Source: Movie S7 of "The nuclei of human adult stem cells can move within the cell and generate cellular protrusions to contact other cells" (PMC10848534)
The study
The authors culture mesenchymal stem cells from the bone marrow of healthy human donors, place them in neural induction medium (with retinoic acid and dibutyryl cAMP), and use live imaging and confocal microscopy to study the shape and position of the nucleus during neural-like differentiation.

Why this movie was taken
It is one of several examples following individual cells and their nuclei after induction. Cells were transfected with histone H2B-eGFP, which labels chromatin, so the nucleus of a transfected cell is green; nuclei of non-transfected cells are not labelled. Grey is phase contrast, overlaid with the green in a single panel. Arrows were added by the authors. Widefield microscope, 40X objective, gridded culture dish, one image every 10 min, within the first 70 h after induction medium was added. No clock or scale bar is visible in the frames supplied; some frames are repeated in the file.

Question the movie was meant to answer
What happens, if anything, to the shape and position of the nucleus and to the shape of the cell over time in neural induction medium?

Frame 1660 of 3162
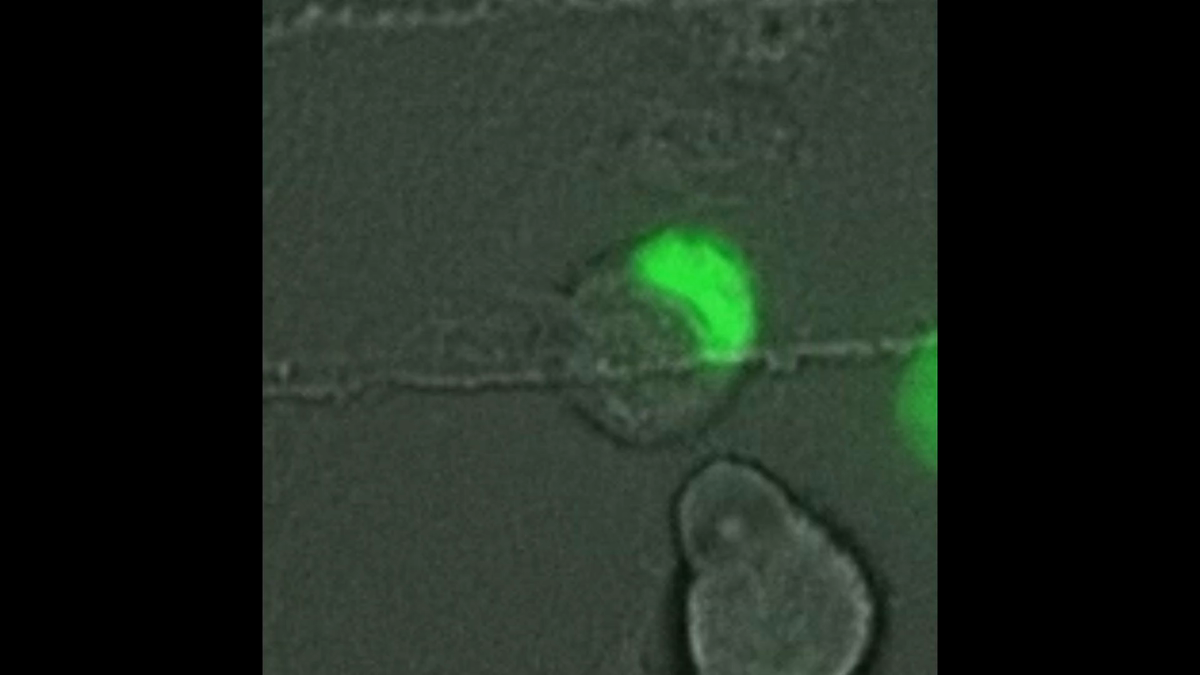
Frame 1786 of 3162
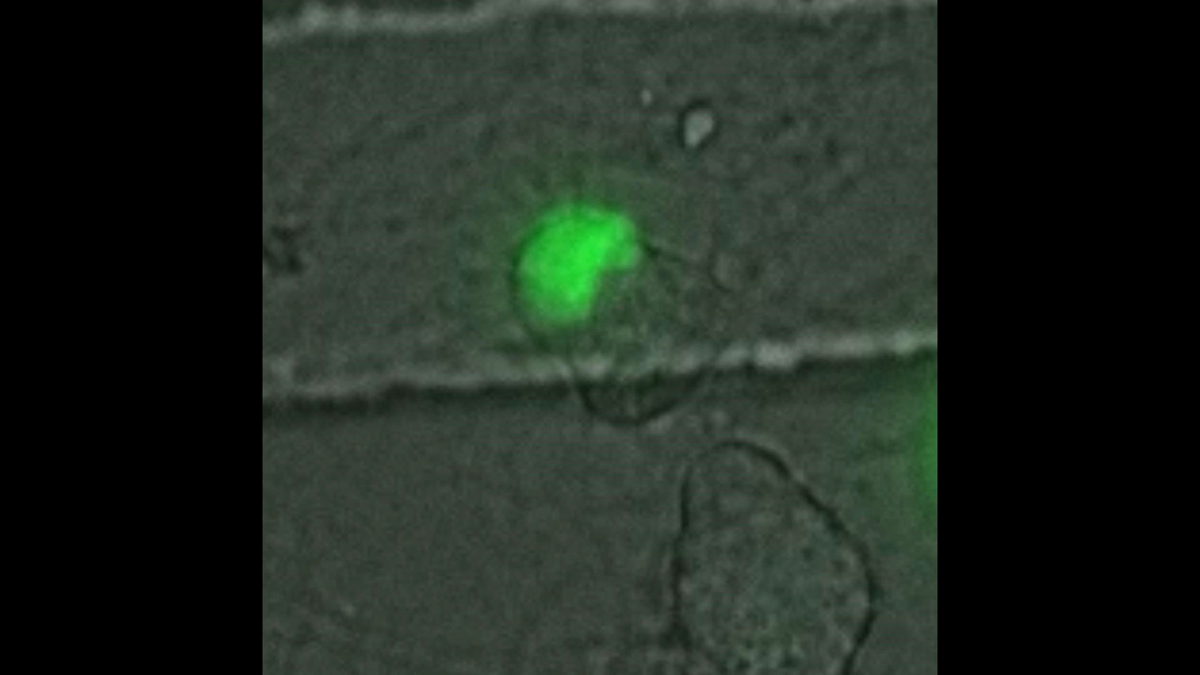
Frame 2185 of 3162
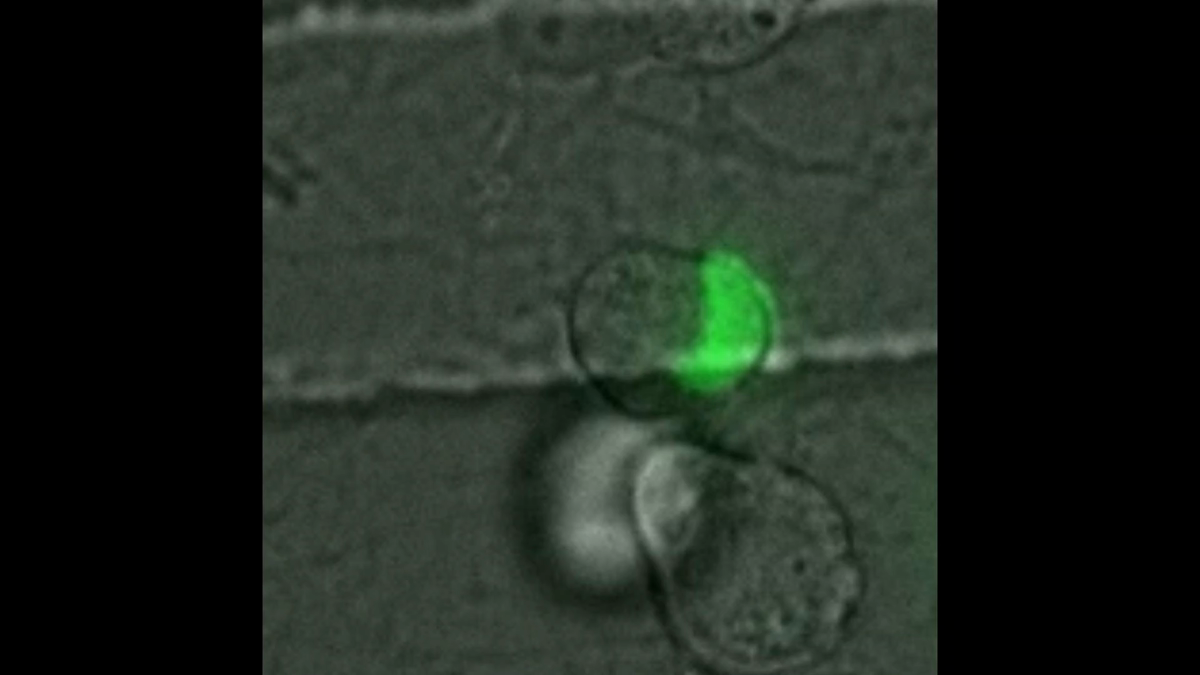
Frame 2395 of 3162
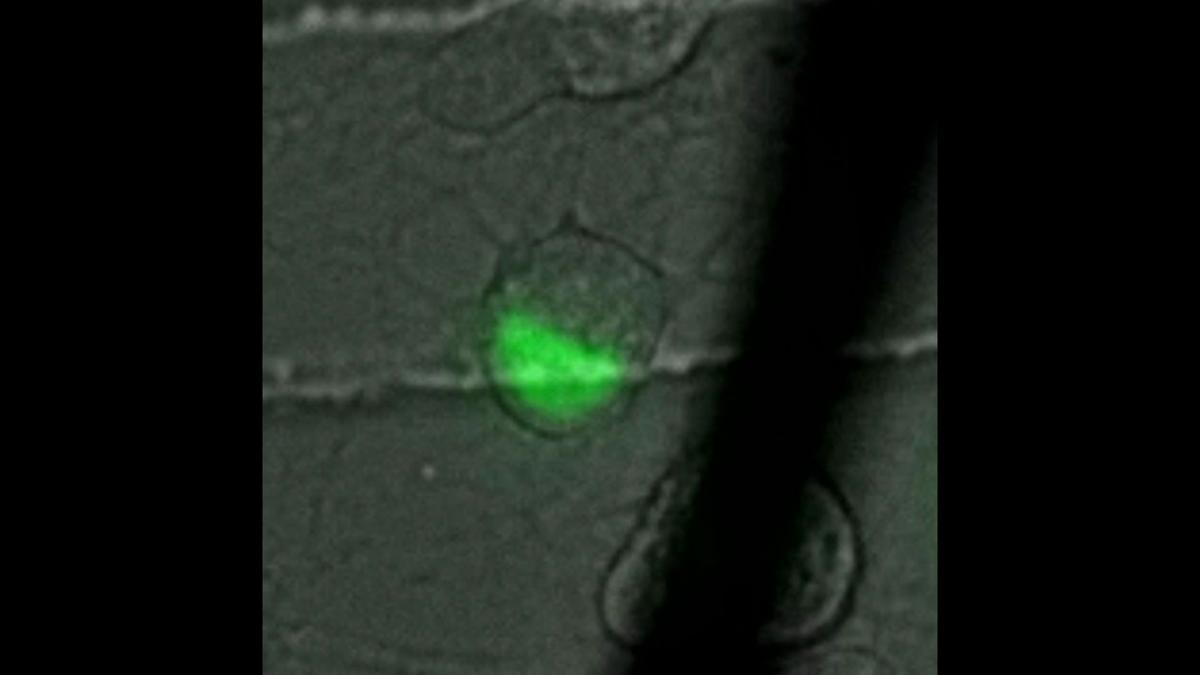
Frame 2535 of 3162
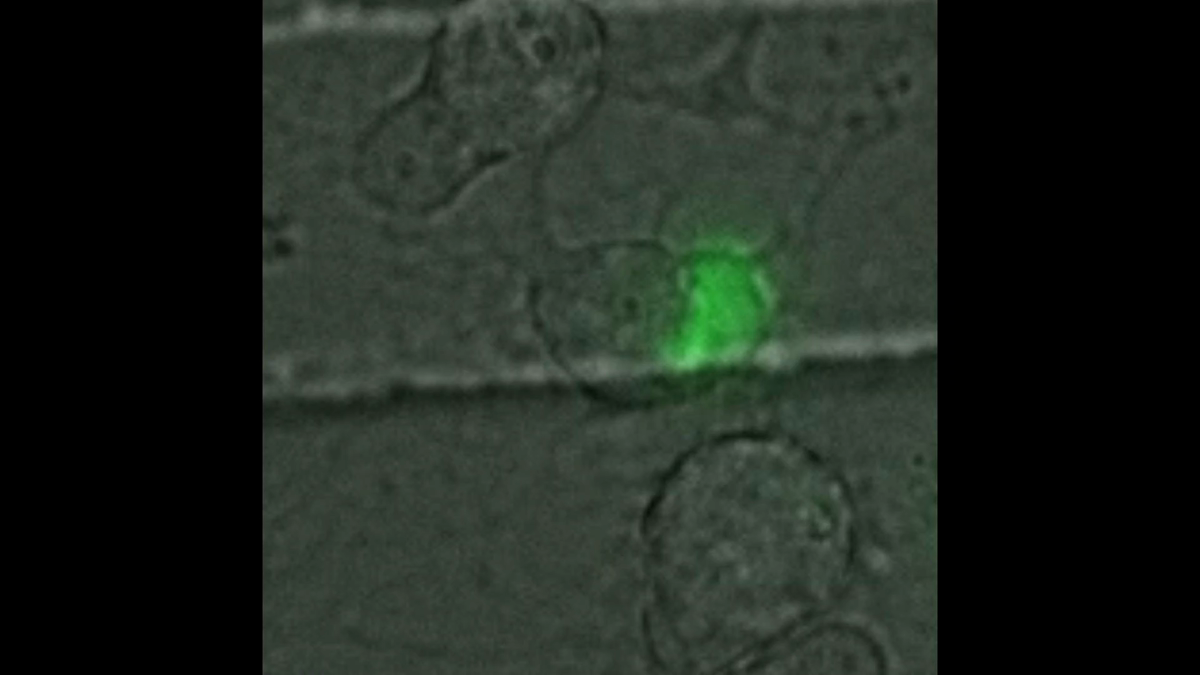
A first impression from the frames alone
Three neighbouring cells turn their nuclear end or lobe in the same sense. Seen: after its reversal the marked nucleus circles counterclockwise as displayed for about two and a half turns. The neighbour's tip also goes counterclockwise, from upper left (2165) through left (2346), lower left (2436-2616) and bottom (2887) to lower right (3158). The third cell's lobe goes from the left (2256-2346) to the lower side (2707), then wavers. Established: actin in other cell types can have an intrinsic handed swirl. Inference: a chiral cortical or microtubule flow could give the orbit a preferred direction. The first clockwise phase of the marked nucleus (1373-1478) argues against a strict bias, and three cells can agree by chance.

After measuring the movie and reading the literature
Nuclei circle both ways; no shared handedness
One labelled stem-cell nucleus circles inside its cell about 2.4 times counterclockwise, but of the three circling nuclei I could follow through a full turn in this paper two go clockwise, so the late agreement of three neighbours in this movie does not show a shared handedness.

The claim needs three tests: that the cells share a sense, that other cells share it too, and that a chiral cytoskeleton drives it. The first holds only late in the movie, the second came out against it, and the third cannot be run here: no cytoskeleton marker, perturbation or confirmed image orientation.

The central motion is real. After rounding up, the cell's crescent-shaped nucleus travels around the cell edge. It advances about 870° counterclockwise as displayed between frames 1540 and 2700, 2.4 turns in 26 h, and dense frames agree. Its speed is uneven and it stalls at the top afterwards. The grid line stays within 1°, so the image did not rotate.

Agreement between neighbours is partial. In frames 1900-3000, 3 of 3 cells have net counterclockwise change. But the lower neighbour first swings about 77° clockwise until frame 1801, then 197° counterclockwise, so early in the claimed window it drifts slightly against the marked nucleus. The third cell moves 57° and then 25° back while its body shifts. The marked nucleus had also just gone clockwise: 51° clearly in-plane, more if its pass over the cell is counted.

Other cells decide against one handedness. The same measurement in Movie S4 gives nearly two CLOCKWISE turns; Figure S3A's clock for that cell implies about 30°/h by eye. Figure S3B shows a clockwise circle in about 11 h. Full-turn orbits are thus 1 counterclockwise and 2 clockwise, of 3 cells. Movies S3, S10 and S15 give mixed or overhead moves, scored by eye. Movie S8 is this same cell. If some movies were exported mirrored, the count could change; the neighbour's reversal would not.

Best explanation (inference, about 80%): these nuclei can circle for hours in either sense, and the late agreement of three cells is chance. Chiral actin swirl turns fibroblast nuclei counterclockwise on small adhesive discs (PMC6432717), but it predicts a consistent sense not seen here; a modest bias remains possible. Contact may trigger reversals, but one pair cannot show it.

The circling is already published: Fig. 4 is this cell with time-stamped positions, and the group's 2022 paper describes kidney-shaped nuclei moving 'rapidly around the cell' (PMC9712539). The passages read in either paper score no direction. What is new is only the count of turns, rate and reversals in a few cells.

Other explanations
1. Chiral actin or microtubule swirl with a weak bias (about 10%). For: human fibroblasts on small islands swirl CCW and their nuclei turn CCW with them (PMC6432717, opened); 3 of 3 cells late here. Against: 2 of 3 full-turn orbits are clockwise; reversals in 2 of 3 cells here. Needed test not available: actin marker, perturbation, many cells with known image orientation.
2. Contact coupling between neighbours (about 5%). For: the neighbour's tip touches or faces the marked cell at about 1480-1600 and 2050-2160, near the marked nucleus's reversal; the paper argues nuclei seek contacts. Against: opposite senses at about 1600-1800, and the marked nucleus circles on while contact is only intermittent. One pair cannot test it.
3. Stage, shared flow or image rotation (under 2%): grid line fixed within 1°; cells turn by different amounts.
4. Whole-cell rolling instead of a nucleus moving in a still cell: not excluded for this cell, which lacks fixed landmarks; the authors exclude it only for the cells in Fig. S3. It does not change the conclusion on sense.

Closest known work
PMC10848534 (source, opened): nearest. Same cell and orbit in Fig. 4; sense not analysed; Fig. S3 shows clockwise orbits.
PMC9712539 (same group, 2022, opened): kidney-shaped peripheral nuclei in the same cell state 'began to move rapidly around the cell'. Same phenomenon; no direction in the passages read.
PMC6432717 (opened): fibroblast nuclei rotate CCW with chiral actin swirl; latrunculin-treated keratinocytes clockwise. Similar in directional nuclear turning; differs in cell type, spread geometry, rotation with the cytoskeleton rather than peripheral orbiting, and consistent sense.
PMC10942803 and PMC6527183 (abstracts in search only): statistical chirality of organelle position.
Left as new: only the numbers, i.e. turn count, rate, reversals and both senses.

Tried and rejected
Image or stage rotation (grid angle fixed). Axis-tracking artefact (checked against concavity and by eye). Direction forced by the method (it returns clockwise in Movie S4). In Movie S4 the centroid-about-mean trace backtracks about 70° near frames 71-133, where the axis trace does not; both end at -650 to -700°. MOESM11 as a replicate (same cell: caption, Fig. 4 rows, track correlation 0.94 and 0.98). A constant angular rate (rejected: 0 to 57°/h here). Not done: automatic segmentation of unlabelled cells, and scoring of the second green nuclei in MOESM5 and MOESM18. MOESM5 was first miscropped and scored from a check. One literature search gave nothing relevant.

